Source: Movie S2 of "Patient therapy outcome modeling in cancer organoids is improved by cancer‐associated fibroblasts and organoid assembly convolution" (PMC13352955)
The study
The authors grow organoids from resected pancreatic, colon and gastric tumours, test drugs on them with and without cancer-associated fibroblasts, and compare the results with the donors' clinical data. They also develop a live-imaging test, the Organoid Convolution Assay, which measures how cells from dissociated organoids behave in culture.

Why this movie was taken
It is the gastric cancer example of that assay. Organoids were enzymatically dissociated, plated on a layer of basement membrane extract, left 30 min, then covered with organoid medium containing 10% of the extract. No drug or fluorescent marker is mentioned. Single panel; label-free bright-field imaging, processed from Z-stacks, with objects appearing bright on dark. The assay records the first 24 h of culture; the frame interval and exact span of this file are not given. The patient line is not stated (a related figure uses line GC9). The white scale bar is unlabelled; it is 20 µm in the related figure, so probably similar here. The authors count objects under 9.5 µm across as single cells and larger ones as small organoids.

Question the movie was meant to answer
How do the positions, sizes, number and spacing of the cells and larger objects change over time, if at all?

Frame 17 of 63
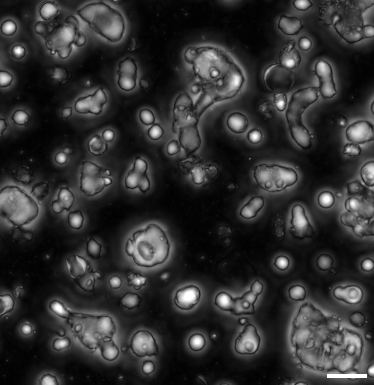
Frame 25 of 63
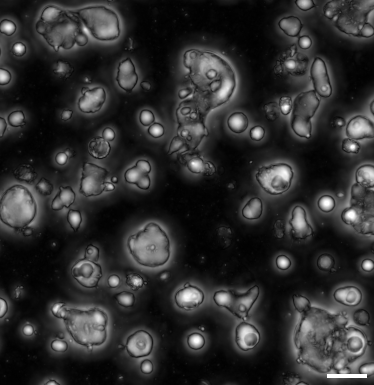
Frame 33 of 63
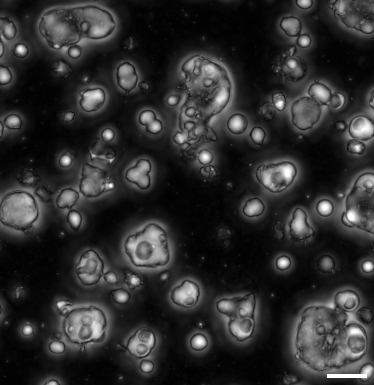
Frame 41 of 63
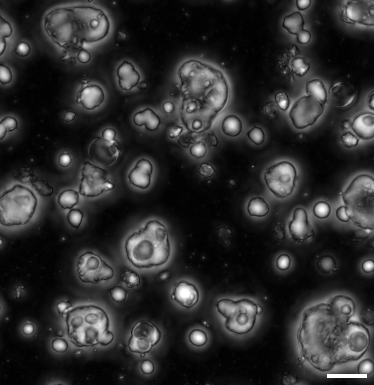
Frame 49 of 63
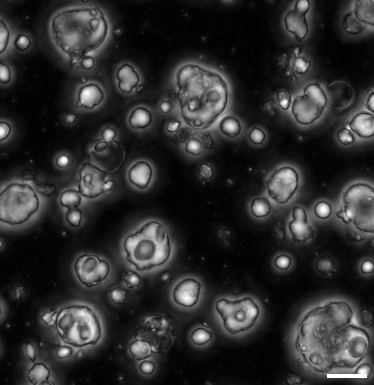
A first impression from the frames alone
An internal compartment becomes the ballooning shell, so a living body seems to eject it before it lyses. Seen: a small ring appears at the doublet's lower end by about frames 22-25 and enlarges by 27-29. The doublet swings so that this end points away from the cord, and the ring bulges out at 31-32. It then balloons as a separate thin shell from about 36 and is gone by 52, while the doublet joins the cord. The notes describe parts of this but not the whole sequence of inclusion, turning, ejection, swelling and loss. Inference: this could be extrusion of a dying or engulfed cell, escape from a cell-in-cell structure, or a vacuole herniating as a giant bleb. Ejection before swelling would protect the remaining cells and link the compartments to the shells.

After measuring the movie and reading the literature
One clump parts from a lobe that balloons
In a movie of stomach-cancer cells regrouping, one small clump develops a bubble-like compartment in one end, that end bulges off behind a neck and then swells into a thin balloon and collapses, while the rest of the clump stays compact and joins its neighbour.

No marker for nucleus, membrane or death exists in this movie, so what follows is shape and timing. The full sequence is seen in one body; 1 of 4 thin shells followed closely shows it.

As the gastric cancer cells regroup, most small clumps round up and merge. In one short clump a tiny compartment appears in the lower end at about frame 24 and grows to 9 px (about 4.5 µm) by frame 28. From frame 26 the detector sees it clearly against the opposite end; before that it cannot. The clump swings, and from frame 30 that end bulges out. What leaves is not the compartment alone: a bright crescent caps it, and a neck forms behind it. The clump's projected area falls by about 20-27%. The lobe is 13-16 px wide, about 6.5-8 µm, the size of one small cell.

It then balloons, to 26 px at frame 40 and 28-30 px at 47-50. Between 50 and 51 the shell collapses and a small granular remnant stays. At the figure's 20 min per frame, compartment to bulge took about 2 h, bulge to collapse about 7 h. The remainder stays bright and merges with the cord.

The first reader's order of events is right for this clump. Two details change: the shell is the outer surface of a lobe holding compartment and crescent, and a remnant stays. A second clump shows compartment, lobe and balloon, but its lobe swells while still broadly joined and has not collapsed by frame 57. A third shell, present from the start, collapses and leaves debris. A fourth comes from an already granular cell. In the pancreatic movie, compartments mostly become cavities inside clumps; the colon movie is hidden by tracks.

My best reading is a vacuole-bearing cell that parts from the clump and dies by swelling, at about even odds. Crescent, size and remnant support it. A giant bleb of a surviving cell is the main rival, because the shell stays in contact and the second lobe swells while joined. Cell-in-cell escape is less likely, since no cell is seen entering.

The paper measures motion, size, number and spacing, and its assay figure does not show this. Vacuole swelling to rupture and removal before lysis are known. What is left is one full case of their sequence in a regrouping tumour clump; protection of the remaining cells is conjecture.

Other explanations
1. Vacuole or cytoplasm herniating as a giant bleb of a surviving cell, about 28%. For: contact is kept, the shell is thin, area loss is modest, and the second lobe swells while joined. Against: dense crescent in the lobe and granular remnant.
2. Small lumen or apical vacuole opening outward, about 10%. For: compartments are general here and become stable cavities in Movie S1. Against: the ring lies in the end lobe and leaves with cytoplasm.
3. Cell-in-cell (entosis) with inner cell leaving or host dying, about 8%. For: crescent around a round body. Against: no cell is seen entering; the compartment grows from a roughly 3 px spot.
4. Overlap in depth or display artefact, about 4%. Against: ring depth 13-34 versus 1-3 at the control pole (frames 26-29), movement with the body, and a similar lobe in a second body.

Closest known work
Nearest opened: PMC8261248 (passages read), review of methuosis: giant vacuoles, cell swelling, detachment and membrane rupture. Same: vacuole, swelling, rupture. Differs: no inducer is mentioned here, the vacuole's origin is unknown, and in one body a neck precedes the swelling. Left as new: that order inside a regrouping tumour clump whose remainder stays compact, in one full case.

- PMC10066035 (passages read): whole infected, largely non-apoptotic cells extruded from human colon organoids, with removal before lysis suggested to spare the epithelium. Same: that proposed benefit. Differs: virus-driven, polarised epithelium, no vacuole-to-balloon sequence.
- PMC11542918 (passages read): giant single vacuole in detached epithelial cells after actin disruption; reversible, pro-survival. Same: one growing vacuole. Differs: cells survive; matrix suppresses it.
- PMC13547361 (passages read): vacuolar apical compartments fuse at cell contacts to make lumens. Differs: no shedding or lysis.
- PMC7563411 (passages read): entosis review; inner cell may escape. Differs: no entry seen here.
- PMC12779560 (abstract only): ballooning when final rupture in necroptosis is blocked. Same: ballooned late stage.
- PMC8748936 (opened): gastric signet-ring organoids; returned passages do not describe this.
- PMC6551822 (opened): necroptotic bubble commentary; only the heading was returned.

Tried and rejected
- Circle fits at 35-38 locked onto the body or crescent (11-30 px) and are not used; the first version of the fit failed similarly at 32-38.
- The null test for that fit scored high where positions fell on bright cells, so it describes a shell already visible and does not detect one.
- Body areas at t=70-80 leak into neighbours after frame 25; at t=90 they leak in several frames from 40 and are not used there.
- Ring detector before frame 26, rim profile as a collapse test, and summed intensity as a dilution test: all uninformative.
- Shell as the compartment's own wall: unproved, because the crescent lies outside the compartment.
- Lineage from an outside neighbour: rejected, the lobe is continuous with the body at 24-31.
- Shell at (100,180) as a repeat: rejected, it arises from an already granular cell.
- 'Separation before swelling' as a rule: rejected, 1 of 2 lobes.

